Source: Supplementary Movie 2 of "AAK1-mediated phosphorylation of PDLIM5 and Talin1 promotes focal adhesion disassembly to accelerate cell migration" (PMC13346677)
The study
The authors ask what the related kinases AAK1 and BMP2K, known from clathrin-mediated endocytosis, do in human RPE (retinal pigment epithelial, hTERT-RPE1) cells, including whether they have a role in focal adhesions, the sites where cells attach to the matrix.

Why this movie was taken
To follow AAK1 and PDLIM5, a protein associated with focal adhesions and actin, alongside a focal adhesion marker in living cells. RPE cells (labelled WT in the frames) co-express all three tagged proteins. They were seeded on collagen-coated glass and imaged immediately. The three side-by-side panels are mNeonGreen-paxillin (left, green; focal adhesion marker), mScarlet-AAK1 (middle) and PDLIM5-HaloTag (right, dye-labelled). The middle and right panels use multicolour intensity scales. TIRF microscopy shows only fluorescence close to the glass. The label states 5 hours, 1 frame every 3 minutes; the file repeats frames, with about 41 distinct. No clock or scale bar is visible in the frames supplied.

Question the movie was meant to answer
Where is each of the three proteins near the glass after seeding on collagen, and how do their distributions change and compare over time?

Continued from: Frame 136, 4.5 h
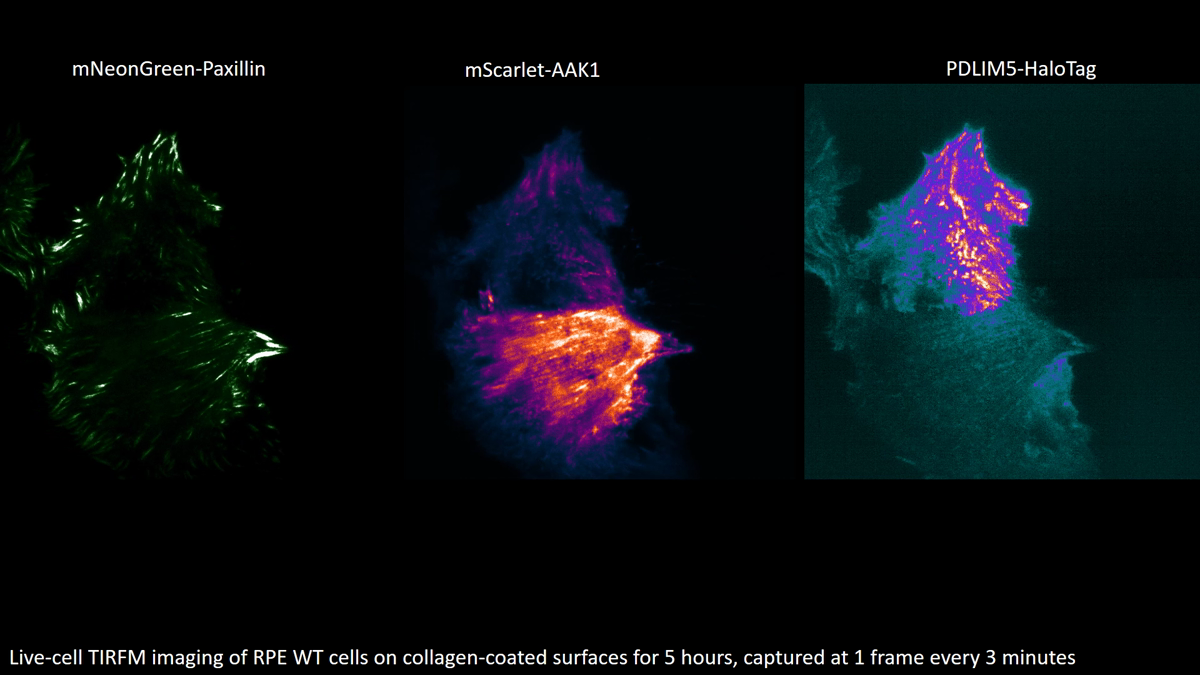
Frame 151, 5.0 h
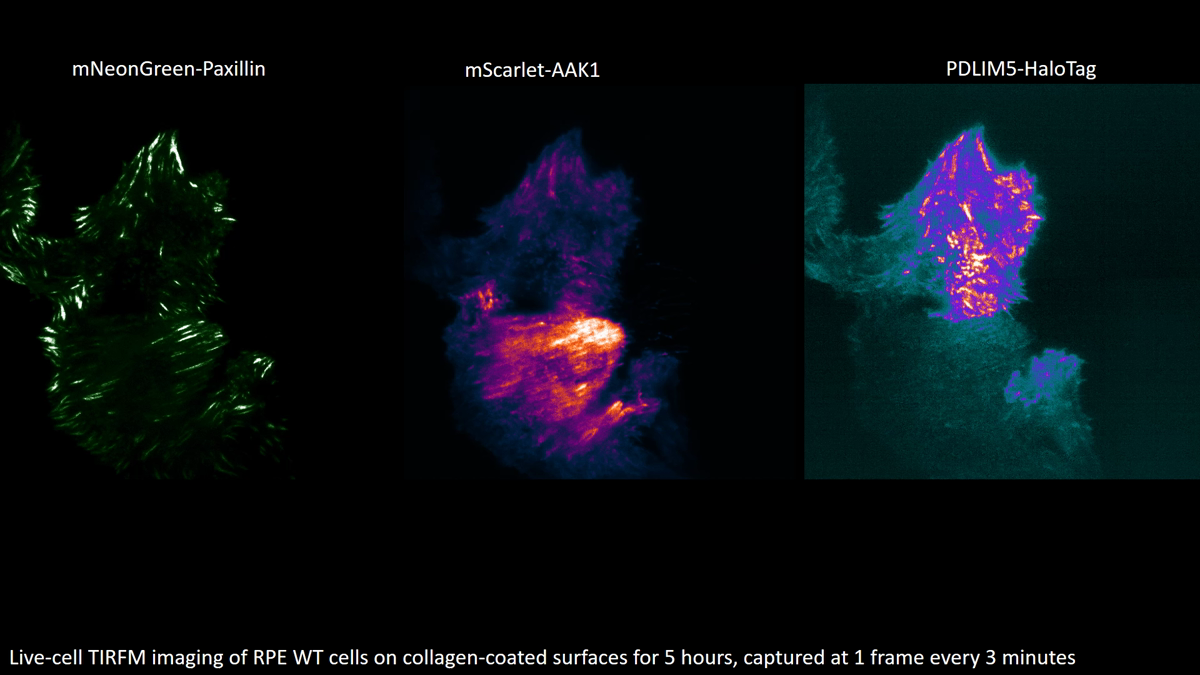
The AAK1-rich cell finally releases its rear: its tail persists to 4.7 h, shortens to a point by 4.8 h and rounds off by 4.9 h. The dense paxillin plaques at the tail disperse as it goes, so stored tension probably pulled it in once those adhesions failed. AAK1 regathers at the blunt end, now overlapping bright paxillin streaks there but forming a much broader patch.

An AAK1-poor cleft opens below, where a neighbour's scalloped lobe carrying PDLIM5 and new paxillin plaques expands into the vacated ground. The PDLIM5-rich cell also widens its side lobe until about 4.9 h, with PDLIM5 and paxillin at its rim. Its older invading lobe builds more distinct paxillin plaques near the border and outer flank, many alongside PDLIM5, as expected if young contacts are maturing. The newly arrived, AAK1-poor cell remains joined to the opposite flank, with paxillin plaques gathered around the contact.

By the end, PDLIM5 marks many peripheral adhesions plus other, probably actin-rich, structures. AAK1 still coincides locally with paxillin above chance, though less closely than at mid-movie, and stays much broader. Whether it acts in adhesions cannot be told from localisation alone.

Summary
These RPE cells turn loose contact with collagen into tensioned adhesions, polarise, then compete for ground. At 0 h, paxillin is mottled beneath small, rounded contact areas. By 0.4–0.9 h, the paxillin-rich cell has spread rapidly and formed marginal clusters, then streaks, as expected when integrin clusters mature behind a protruding edge under myosin pull. From about 1.1 h, a PDLIM5-rich neighbour opens a new lobe; by 2.0–2.6 h its scalloped rim carries paxillin plaques, many with PDLIM5. Meanwhile, the paxillin-rich cell builds a broad front and a narrow rear of converging plaques, while its AAK1 becomes fibrous. From about 2.8 h that rear pulls in, leaving an anchored tail. Between 3.5 and 4.5 h, a PDLIM5-rich lobe occupies ground the AAK1-rich membrane vacates, probably by crawling beneath it; a fourth, AAK1-poor cell reaches the opposite flank by about 4.5 h. The tail releases at 4.7–4.9 h as its plaques disperse. Actin and force were not labelled, so those steps are inferred.

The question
Largely answered for this cluster. Paxillin moves from mottled patches (0 h) to peripheral streaks (0.9 h) and elongated plaques (2.6–5.0 h). PDLIM5, initially diffuse, joins peripheral plaques most clearly in the PDLIM5-rich cell's lobe and peak, where about four-fifths are brighter than their surroundings; it also marks probable actin bundles. This fits reports that spreading and force bring PDLIM5 to adhesions and stress fibres through α-actinin (PMC6262774). AAK1 stays broader, yet from 1.3 to 4.3 h it is locally raised over roughly half to four-fifths of interior plaques in the AAK1-rich cell, against about one-fifth or fewer at displaced positions. The order differs too: PDLIM5 fits plaques about to form and leaves sooner, while AAK1 fits where paxillin was about 8–17 minutes earlier. AAK1's delay weakens in the last hour. Unequal expression, overlapping cells and membrane height limit the comparison. One small cluster cannot establish general behaviour, and localisation cannot show AAK1's function.

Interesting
First, AAK1 trails paxillin and lingers as it falls. It could join older adhesions for endocytic turnover: AAK1's known partner AP2 has been linked to adhesions through its β2-adaptin subunit, which localises there during spreading (PMC3462795). Alternatively, AAK1 may mark membrane still close to the glass after plaques fade. Confidence is fairly high for the order, low for the cause. A membrane marker with AP2, and kinase inhibition during synchronised adhesion disassembly, would separate these.

Second, the invading lobe is filled with PDLIM5 puncta whose paxillin is dim but largely coincident, and AAK1 shares many of them (3.8–5.0 h). They may be nascent adhesions used to push beneath a neighbour, or membrane points touching the glass, which would brighten all three. More distinct paxillin plaques near the border and outer flank by 5.0 h favour adhesion growth there. A membrane marker and active-integrin label would test this.

Third, AAK1-rich membrane withdraws as the PDLIM5-rich lobe advances. The invader may displace its neighbour or merely fill vacated space. Replacement is fairly certain; displacement is not. Confocal imaging in depth of differently labelled cells, with local ablation of the lobe, could distinguish them.

